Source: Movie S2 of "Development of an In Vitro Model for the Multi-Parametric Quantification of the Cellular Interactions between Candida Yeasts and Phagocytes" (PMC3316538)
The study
The authors build an in vitro assay combining microscopy, fluorometry, flow cytometry and viability tests to follow three Candida species together with J774 murine macrophages or human neutrophils, measuring both phagocytes and yeasts over time.

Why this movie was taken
It is the live-imaging companion to the infection assays, for one species. J774 macrophages in a glass-bottom dish are infected with live wild-type Candida glabrata (ATCC 90030), a species that exists only as a unicellular yeast. The opening title card gives the ratio as 1M:5Y, one macrophage to five yeasts. The view is a single greyscale transmitted-light panel with no fluorescence colour apparent. Methods for the movies: inverted video-microscope, 37°C, 5% CO2, one recording every 2 min for 6 to 9 h, with 2 µm z steps over 14 µm; a figure legend instead mentions a 24 h incubation, so the total duration is unsure. No clock or scale bar is visible in the frames supplied.

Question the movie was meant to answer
How do macrophages and C. glabrata yeasts interact over time when yeasts are in excess, and what becomes of each cell type?

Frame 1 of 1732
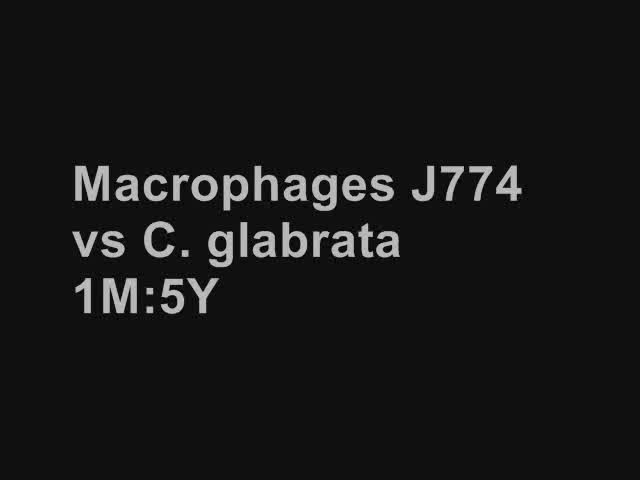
J774 macrophages, a mouse phagocyte line, are about to face live *Candida glabrata*, with the title card giving one macrophage to five yeasts. In other work, macrophages recognise wall sugars on *Candida*, notably β-glucan through dectin-1 and mannans through lectin receptors. Actin then drives the membrane around the bound yeast and seals it into a phagosome, which normally acidifies and fuses with lysosomes to kill and digest its cargo.

*C. glabrata* tests that last step. It stays a budding yeast, so it cannot pierce its host with hyphae as *C. albicans* does. In other studies it instead limits phagosome acidification, withstands oxidants, recycles its own contents by autophagy and buds inside the macrophage, which may eventually burst.

An excess of yeast therefore sets uptake against growth: macrophages can engulf several cells each, but any yeasts left outside, or surviving inside, can keep dividing. Without fluorescence, engulfment will have to be judged from yeasts moving with a macrophage and lying within its outline, and killing will be hard to tell from simple failure to bud.

No cells are visible yet, so the card establishes only the starting mixture; how far contact or uptake has already gone remains unknown.

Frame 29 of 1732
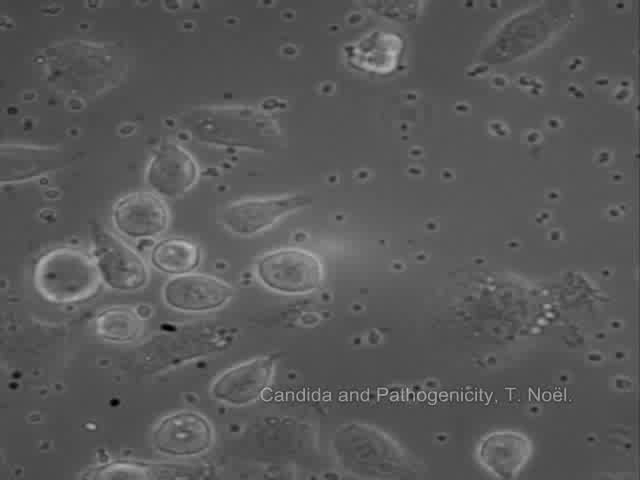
The encounter is at an early stage: most *C. glabrata* still lie free between the macrophages, as single cells and as pairs or small clumps that probably include mothers with attached buds. Yeasts cannot swim, so once they have settled, contact depends largely on macrophages crawling or extending membrane to reach them.

The J774 cells appear unevenly equipped for that. Some are spread thin and granular, so their actin and adhesions are pulling them flat against the glass. Others taper to a tail, the polarised shape of a probably migrating cell, and several in the cluster are round with bright halos, so they are thicker and weakly spread, newly settled or perhaps nearing division.

A few yeasts touch macrophage edges or overlap flat cells, but one still image cannot separate binding from engulfment. One compact, bright, lumpy macrophage with yeasts at its margin may be dying or strongly ruffling; whether it moves again will help decide.

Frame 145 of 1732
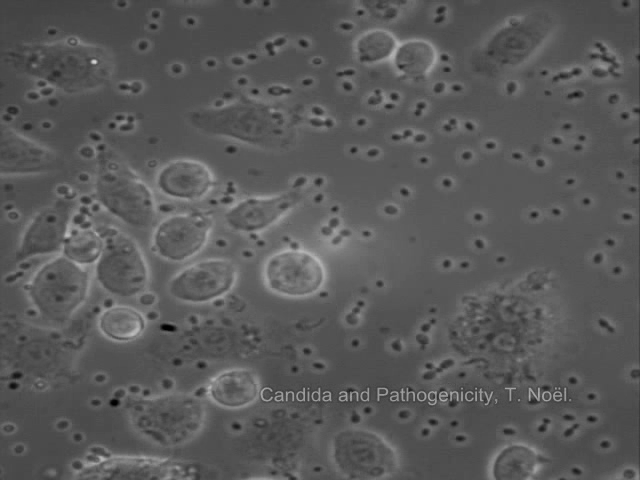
Macrophages are dividing while yeasts accumulate around them. The compact, lumpy macrophage was not dying, as I suggested earlier: it split into two smooth, rounded cells that still touch. Its lumps fit the blebbing common in late division, when the contracting actomyosin cortex briefly pushes membrane out.

The large round cell in the cluster did the same, blebbing violently and then breaking into several bodies. At least three cells now occupy its place, two of them spreading again and a small one still round between them. That may be a multipolar division, which aneuploid tumour lines can undergo, although neighbours crowd the view.

Outside, *C. glabrata* in the open gap rises from about two dozen to about forty cells, within roughly half an hour if recordings are 2 min apart. Many newcomers are single, so yeasts settling from the medium or drifting in probably contribute alongside budding, which best explains the small daughters in pairs. Dark, yeast-sized spots inside a few macrophages, including one re-spreading cell, are probably engulfed yeasts, but uptake visibly lags behind supply.

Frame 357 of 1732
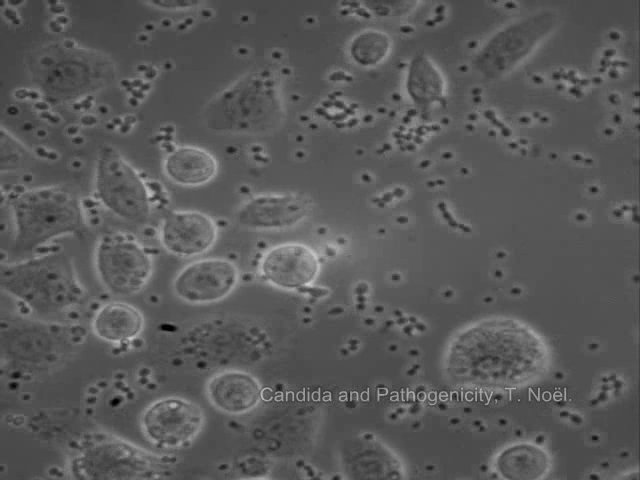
*C. glabrata* is gathering into clumps faster than macrophages take it up. In the open gap, single yeasts, pairs and short chains drift, meet and stay together: one three-cell chain gains cells at its end within a few recordings, and neighbouring groups close into a compact clump. That is too quick for budding alone, so cell-to-cell sticking probably builds the clumps while slower budding enlarges them. The number of yeasts in the gap climbs early in the interval and then levels off.

Uptake has nevertheless picked up. The macrophage that re-spread after division gathered yeasts along its margin, and yeast-sized bodies now lie within its outline. A very flat cell below the cluster holds many more yeasts around its nucleus than before. New uptake or budding inside phagosomes could explain this, though yeasts growing on or under so thin a cell would look similar. Nearby macrophages contain few or none, so the load is uneven.

The large granular macrophage has pulled in its ragged margin and become a smooth, thick dome, probably by releasing adhesions and contracting its cortex. This could precede division or reflect stress; it has not lysed.

The small round cell in the suspected multipolar division soon ceased to be distinct, perhaps fusing back with a sister, so three lasting daughters now look less certain.

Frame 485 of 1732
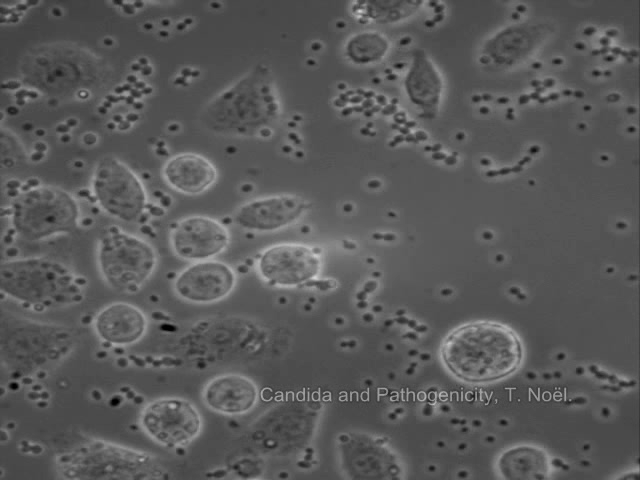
Several macrophages are drawing in, most strongly the large granular one. It has shrunk steadily from a broad dome to a smaller, nearly round body with a sharp bright rim, so it is probably still releasing adhesions while cortical actomyosin tightens. It has neither divided nor lysed. The slow contraction and persistent dark granules make mitotic rounding possible but unproven; stress from its contents remains an alternative. Two macrophages at the cluster's edge have also lost their ragged margins, one with yeasts crowded along its side.

Clear new uptake is scarce. One rounded macrophage below the cluster contains several distinct round compartments that are probably phagosomes or vacuoles, while the very flat cell's yeasts look less distinct, which a focus change could explain as easily as digestion.

In the gap, a *C. glabrata* chain drifts, touches a clump, leaves it and turns as one unit. Its cells are firmly attached, but because chains also gained passing yeasts earlier, they need not all be mothers and daughters. Clumps beside the macrophages enlarge or merge, but many free yeasts stay single or paired, so growth over this interval looks modest.

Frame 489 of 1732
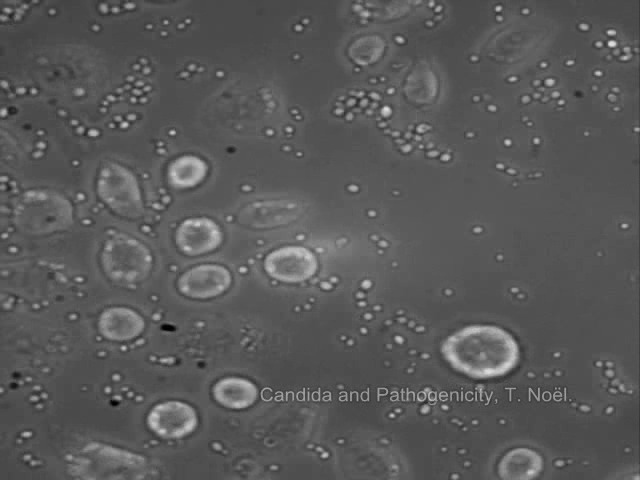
No biological change can be read here: the whole field reverses contrast between one recording and the next, probably only a couple of minutes apart, so this is a focus shift, not a collective response. The rounded macrophages' smaller, brighter bodies are therefore no evidence of contraction or death, and the large granular one remains intact and undivided.

The new focus does test which inclusions are yeasts. Free *C. glabrata*, dense and nearly spherical, now act as tiny lenses and appear bright. Several dark bodies in the two touching round macrophages and in the tapered neighbour to their side also turn bright, which supports yeasts inside or closely attached to them. Macrophage thickness shows too: domed cells stay conspicuous while spread ones nearly vanish.

In the very flat cell, most bodies around the nucleus fade instead of brightening like free yeasts. My earlier reading of a heavy yeast load there looks less secure; they may be granules, vacuoles or degraded yeasts, though a different height could also explain it.

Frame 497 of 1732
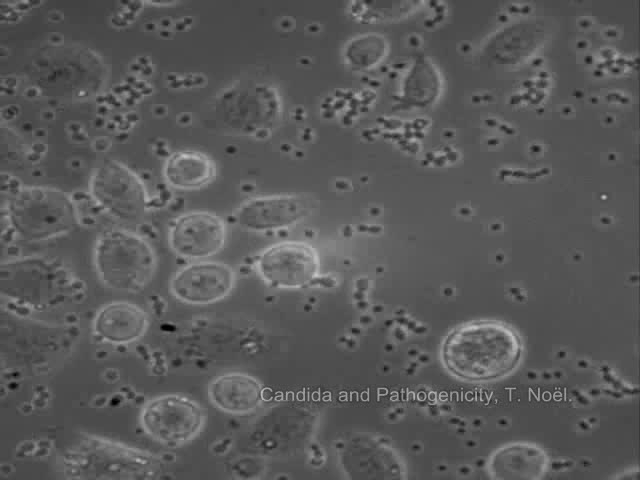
The macrophages and yeasts are essentially where they were; focus has returned in one step, so the apparent swelling of the rounded macrophages and darkening of *C. glabrata* are not responses. The macrophages remain intact, and growth is not measurable over so short an interval.

The return strengthens the case for uptake. Several bodies in the two touching round macrophages switch contrast in step with free yeasts both ways, so they are probably whole, dense yeasts, inside or tightly attached. Their viability remains unknown.

The very flat cell looks mixed: some yeast-sized bodies darken again, softening my doubt about its load, while a refractile cluster nearby stays bright and is more likely vacuoles or granules.

The large rounded macrophage is packed with granules and vacuole-like bodies and shows no clear chromosome plate. That leaves stress or heavy internal cargo at least as plausible as mitotic rounding, though its contents could hide a plate.

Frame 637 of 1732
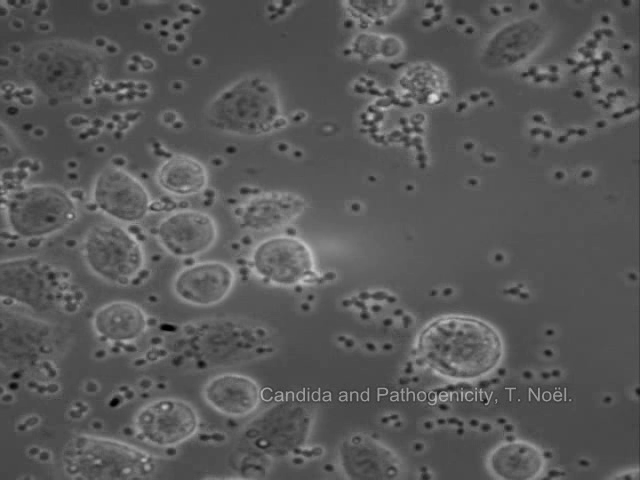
The large granular macrophage is actively hunting *C. glabrata*, which corrects my earlier stress-or-mitosis reading. It first throws up ruffles on the side facing the yeast clump, then moves and stretches toward it, and finally rounds up again with dark, yeast-sized bodies just inside that edge and fewer yeasts outside. Actin polymerisation probably drives the advance and the phagocytic cups, with contraction drawing the cell back together; some yeasts may still be only attached.

Contact does not guarantee uptake. The bright macrophage at the cluster's edge repeatedly reshapes membrane around adjacent yeasts, yet some remain outside it. The thin, elongated cell beside it, smooth for most of the interval, turns coarse and loses its outline at the end.

Two neighbours beyond the cluster also change sharply. The round one turns lumpy and then two-lobed, with unequal lobes; later the tapered one abruptly loses its tail and becomes a bright, lumpy ball beside a yeast clump. Blebbing death fits, but so does division, since similar lumps preceded it earlier.

Free yeast groups drift together and link into one continuous mass, while the open gap thins out. Budding is slower but visible: an isolated pair beyond the hunter puts out a bud.

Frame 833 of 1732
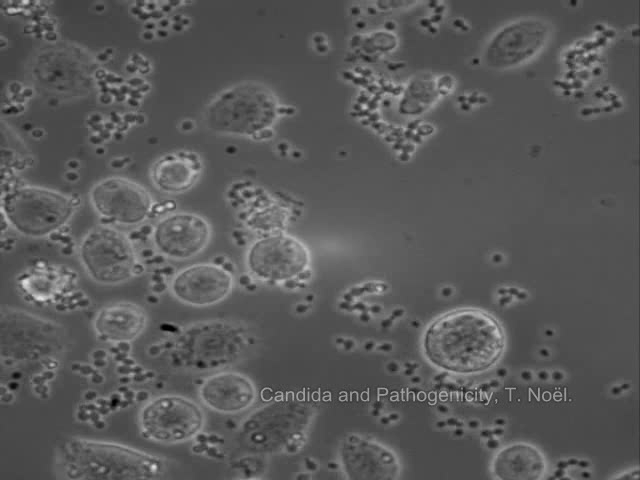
Macrophages are now being lost while *C. glabrata* persists around them. A flat macrophage bordered by yeasts stays spread for most of the interval, then coarsens and abruptly collapses, within a few recordings, into a small, bright, lumpy ball. Such fast detachment with blebbing probably marks death, with adhesions failing and the cortex contracting. It has not split, though mitotic rounding isn't yet excluded.

The two doubtful cells beyond the cluster now favour death over division: the lumpy ball has lost its bright texture, leaving a shrunken grey body with one round bleb, and the two-lobed cell remains a small remnant. Neither yields re-spreading daughters. Yeast damage is one possible cause, but no yeast is seen bursting out.

The elongated cell that had just turned coarse beside the cluster's bright edge macrophage shrinks to an irregular remnant crowded by yeasts. The bright macrophage itself stays smooth and full, with yeasts collecting along its outer side. Most neighbours stay intact, as does the large hunter, round but undivided, so loss is patchy.

The open gap is now almost empty of free yeasts, which have drifted into clumps or out of view. Clumps below and beside the cluster have enlarged, so gathering contributes at least as visibly as budding.

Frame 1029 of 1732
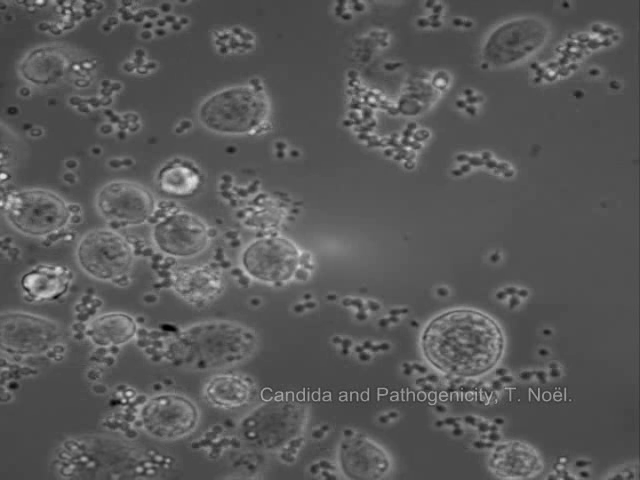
Violent surface change is spreading among the macrophages. Three smooth, rounded cells (the lowest of the cluster, one below it and one beyond the large hunter) turn abruptly, one after another, into coarse, halo-less bodies of nearly the same size. Membrane failure could look like this, but so could a cortex pushing out many blebs. The second is at least as likely, because another macrophage beside yeast clumps passes through the same coarse stage and then regains a smooth outline within the interval. It may have been handling yeasts, but uptake is unclear. A flat, granular macrophage also loses its margin late, leaving groups of round bodies that may be yeasts or vacuoles.

In contrast, the macrophage that collapsed earlier stays a compact, bright ball without dividing, so death is now likelier than mitosis. A vacuolated neighbour shrinks the same way.

The hunter stays intact and undivided. *C. glabrata* buds slowly but visibly: beside the hunter, a row of three single yeasts gains small buds and becomes a chain of about six, perhaps helped by a passing cell. Other single yeasts there do not bud at all, so growth is uneven. No yeast escape is visible, so the cause of the macrophage changes remains open.

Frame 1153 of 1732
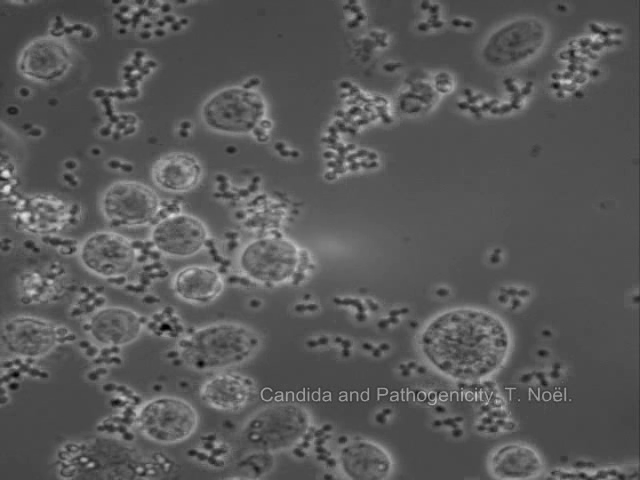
Violent surface blebbing in these macrophages can subside. Two of the three coarse, halo-less cells, the lowest of the cluster and the one beyond the large hunter, regain smooth, rounded outlines; the hunter's neighbour does so first. Leaked cytoplasm would not return, so their coarseness more likely came from actomyosin pushing out many blebs and then pulling them back or letting them subside. Both end compact and rounded, which may mean recovery or a quiet stage after blebbing in dying cells. The third stays lumpy, and a smooth macrophage at the cluster's outer side now becomes coarse too.

The two compact bright balls diverge. One loses its bright rim and fades to a faint, granular remnant, the clearest membrane failure here, as in secondary necrosis. The other turns lumpy and then broadens into a paler, rimmed body, perhaps swelling or re-expanding.

The hunter widens slightly but stays intact. *C. glabrata* clumps mostly shift and join; a single yeast beside the hunter only elongates, as if starting to bud, so growth is slow. No escape is visible.

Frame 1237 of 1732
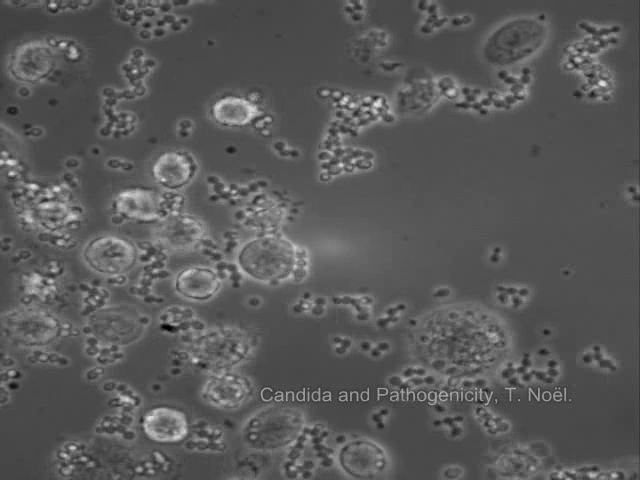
Macrophage failure is accelerating, and it now reaches the large hunter. It keeps its sharp rim at first, then loses it and stays a broad, coarse, fuzzy-edged body. Similar coarsening reversed before, so extensive blebbing remains possible, but with its thick, domed profile gone, membrane failure and leakage are more likely.

Neighbours diverge. The macrophage above the cluster and one below it shrink into dense, bright balls, probably by expelling water and contracting their cortex, as in apoptotic shrinkage. The outer cluster cell does this earlier, then partly re-expands, so shrinkage is not always final. Another loses its rim, turns lumpy, then condenses, while the cell touching it abruptly fades. A slight focus shift may exaggerate contrast, but cannot drive neighbours in opposite directions.

The macrophage beyond the hunter coarsens again with rounded blebs, making its earlier smoothing look more like a pause than recovery.

*C. glabrata* grows only slowly: the elongated single yeast beside the hunter now carries a small bud, while other singles nearby stay unbudded and a drifting group joins the chain at the hunter's edge. No yeast visibly bursts out, so what kills the macrophages remains unproven.

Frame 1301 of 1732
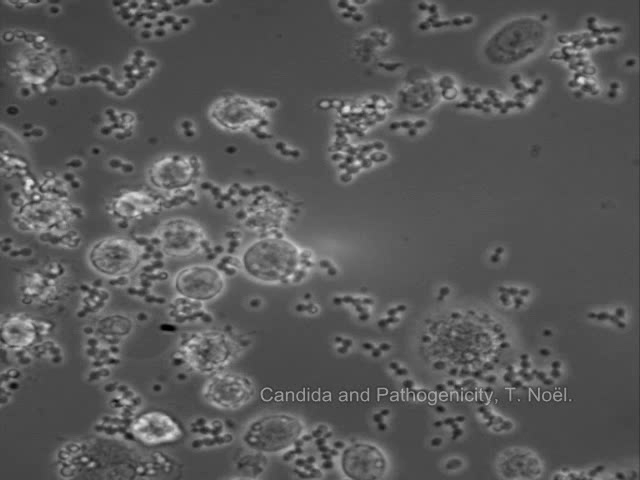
The clearest lysis so far comes in a pale macrophage below the cluster. Its body thins until an oval with dark internal spots, probably the nucleus and nucleoli, stands exposed, while a nearly empty membrane balloons out beside it. A failed plasma membrane admits water and loses cytoplasm, as in necrosis or pyroptosis, though the route is unknown here. This is the macrophage that blebbed violently and then smoothed beside the yeast clumps, so its smooth outline was not lasting recovery. No yeasts pour out, so bursting from a heavy yeast load looks unlikely in this cell.

The hunter's granules and dark, yeast-sized bodies gather within a pale fringe, and its sharp rim does not return, which further favours membrane failure.

Others differ. A flat, coarse macrophage beside the lysed cell contracts into a smaller, brighter, lumpy body, while the condensed cell above the cluster broadens and pales, as does one at its outer edge, suggesting swelling after shrinkage. Within the cluster, a coarse, faded macrophage quickly regains a smooth rim, so fading alone doesn't prove death.

*C. glabrata* chains mostly rearrange, with little clear growth.

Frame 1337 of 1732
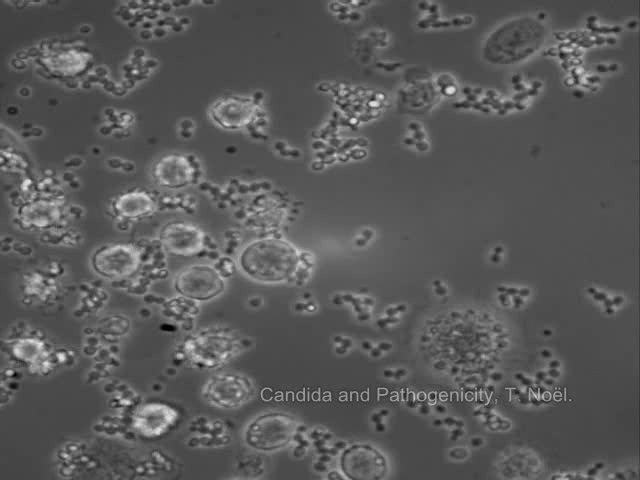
Macrophage shrinkage is spreading to isolated cells, while the cells already judged lysed stay inert. The macrophage at the outer edge beyond the cluster, crowded by yeasts, first condenses into a compact, bright body, then lengthens sideways as the yeast chains beside it rearrange, so its cortex can probably still generate force. The bright macrophage level with the lysed cell shrinks more steadily and becomes irregular, with bright round bodies clustered at its side; these could be blebs or displaced yeasts.

The lysed macrophage's exposed oval remains in place without regaining cytoplasm around it. The hunter likewise keeps its pale fringe and recovers neither rim nor motion, strengthening the case that both are dead. The contracted ball below the cluster changes outline slightly but has neither divided nor spread again.

Late brightening inside several cluster macrophages matches a similar change in yeasts, so a small focus shift is likelier than sudden condensation. *C. glabrata* chains turn and drift as connected units; net growth is not clear here, and no yeasts burst from a macrophage.

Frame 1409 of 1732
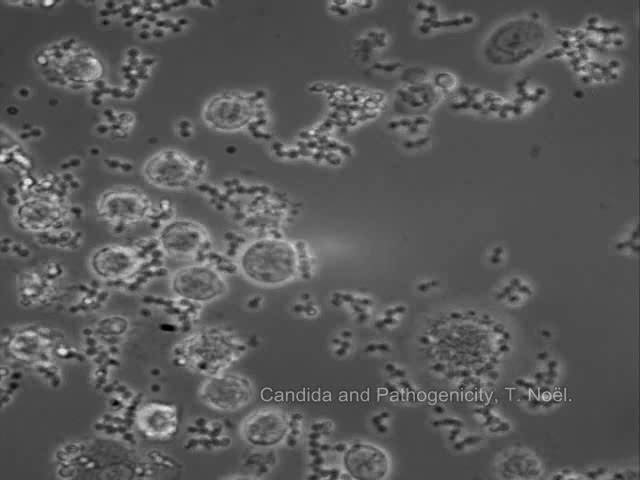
Little new loss of macrophages is visible, and those still intact mostly stay rounded rather than spreading or advancing on yeasts. The isolated, yeast-crowded macrophage at the outer edge draws from an irregular shape into a smooth, round body, leaving round bodies, probably yeasts or blebs, at one side. Its cortex is probably still under tension, though rounding alone doesn't prove health. A lumpy macrophage below the cluster becomes more even, perhaps as blebs subside.

Many macrophages brighten and pale together, and free yeasts change with them, so this is focus. The bright macrophage level with the lysed cell follows that pattern, so I probably overstated its shrinkage. The hunter and the exposed oval stay inert; dark, yeast-sized bodies at the hunter's edge match free yeasts, suggesting whole *C. glabrata* in or on its remains.

Yeasts line the large smooth cluster macrophage without clear uptake. Elsewhere chains drift, turn and join clumps as connected units, so clump enlargement needn't mean budding. No yeast bursts out.

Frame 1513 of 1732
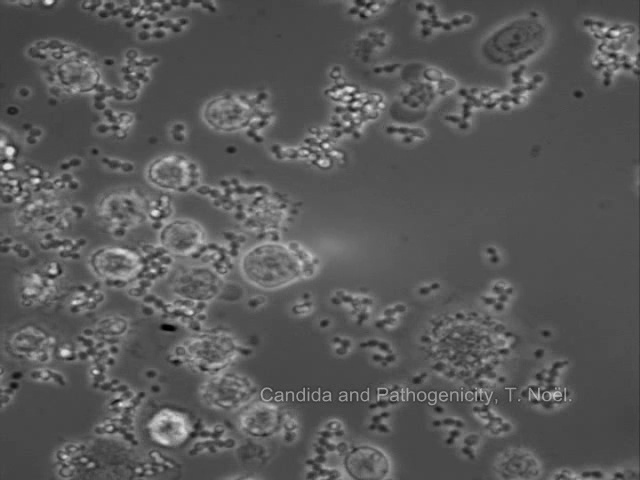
Two opposite fates now sit side by side: some macrophages still grip *C. glabrata* while neighbours fail. The large smooth cluster macrophage, whose yeasts earlier lined its outside without clear uptake, draws its margin into a blunt point around them and holds it there. Actin is probably pushing membrane over the row, though the cup may not have closed. The macrophage above and beside it likewise comes to hold yeasts just inside its edge, so uptake may continue.

The cell below them widens, then loses its rim late and becomes coarse, with a smooth, pale balloon growing beside it. Because the balloon resembles the earlier lysed cell's, membrane failure with swelling is likelier than reversible blebbing. This is the lowest cluster cell, which blebbed earlier and then stayed smooth for a long time, so here too subsiding blebs preceded failure rather than recovery. Two others, at the cluster's upper side and farther outward among dense yeasts, also fade late to granular bodies, while adjacent cells keep sharp rims, so focus alone cannot explain it.

No yeasts burst from these failing cells. Outside, chains mostly turn and regroup, leaving net growth unclear.

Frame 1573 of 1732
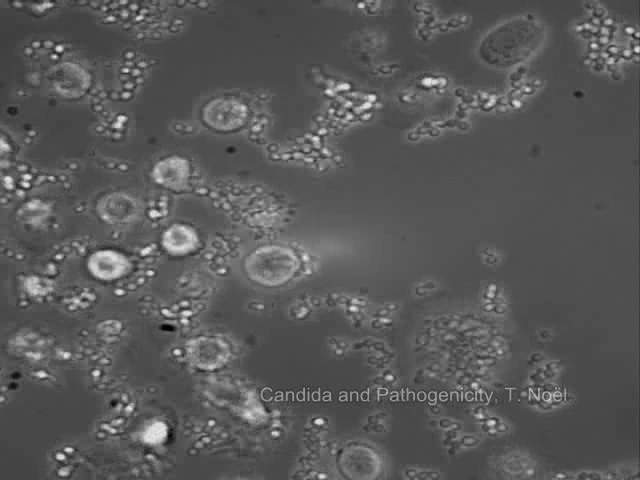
Macrophage loss continues below the cluster. A rounded macrophage there, with yeasts along its side, quickly loses its rim and becomes a flat granular patch, probably through membrane failure. The contracted bright ball nearby goes more slowly: it turns notched and lumpy, then shrinks to a smaller, dense, irregular body without dividing or spreading again. That favours apoptotic-like death over mitosis.

The late, field-wide contrast reversal is a focus shift, but it shows which macrophages keep their thickness. Several cluster cells stand out as smooth, dense domes, so they have probably kept their cytoplasm. The cell with the pale balloon nearly vanishes after its balloon spreads and fades, which strengthens the case for lysis.

Many bodies in the hunter stay dull while free *C. glabrata* brighten, so I probably overestimated its whole yeasts; some may be granules. The large smooth macrophage still holds yeasts at its margin, outside its main dome, so completed uptake remains unproven. No yeast bursts out, and chains mainly shift, with no clear growth.

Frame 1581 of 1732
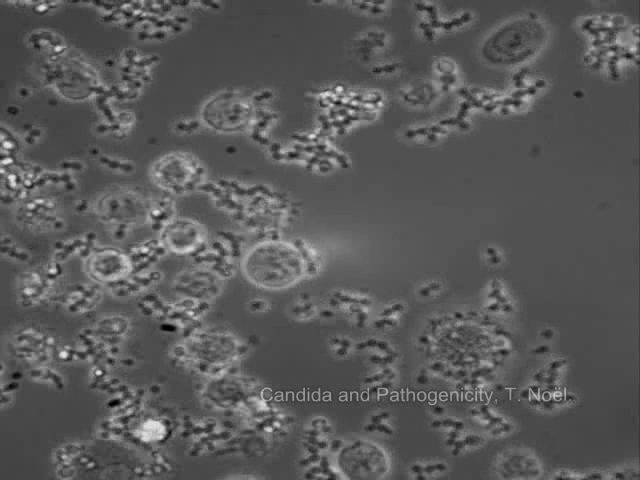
No new death, uptake or budding can be read here, because only two successive recordings are compared, probably a couple of minutes apart, and the whole field flips contrast between them. The apparent widening of the round macrophages and darkening of the yeasts are therefore focus, while *C. glabrata* chains keep their places.

The two focal levels do help sort the macrophages. The two bright domes within the cluster become pale-rimmed, round cells with granular interiors, so they have probably kept an intact boundary and much of their cytoplasm. The shrunken body below the cluster stays bright at both levels, consistent with dense, condensed remains. A round macrophage above it now looks coarse and rimless while others keep rims; it may be failing, but the focus step hides when that began.

Yeast-sized bodies around the hunter's edge darken with free yeasts, so I probably discounted its whole yeasts too strongly. The large smooth macrophage's yeasts still sit outside its main rim, leaving engulfment unproven.

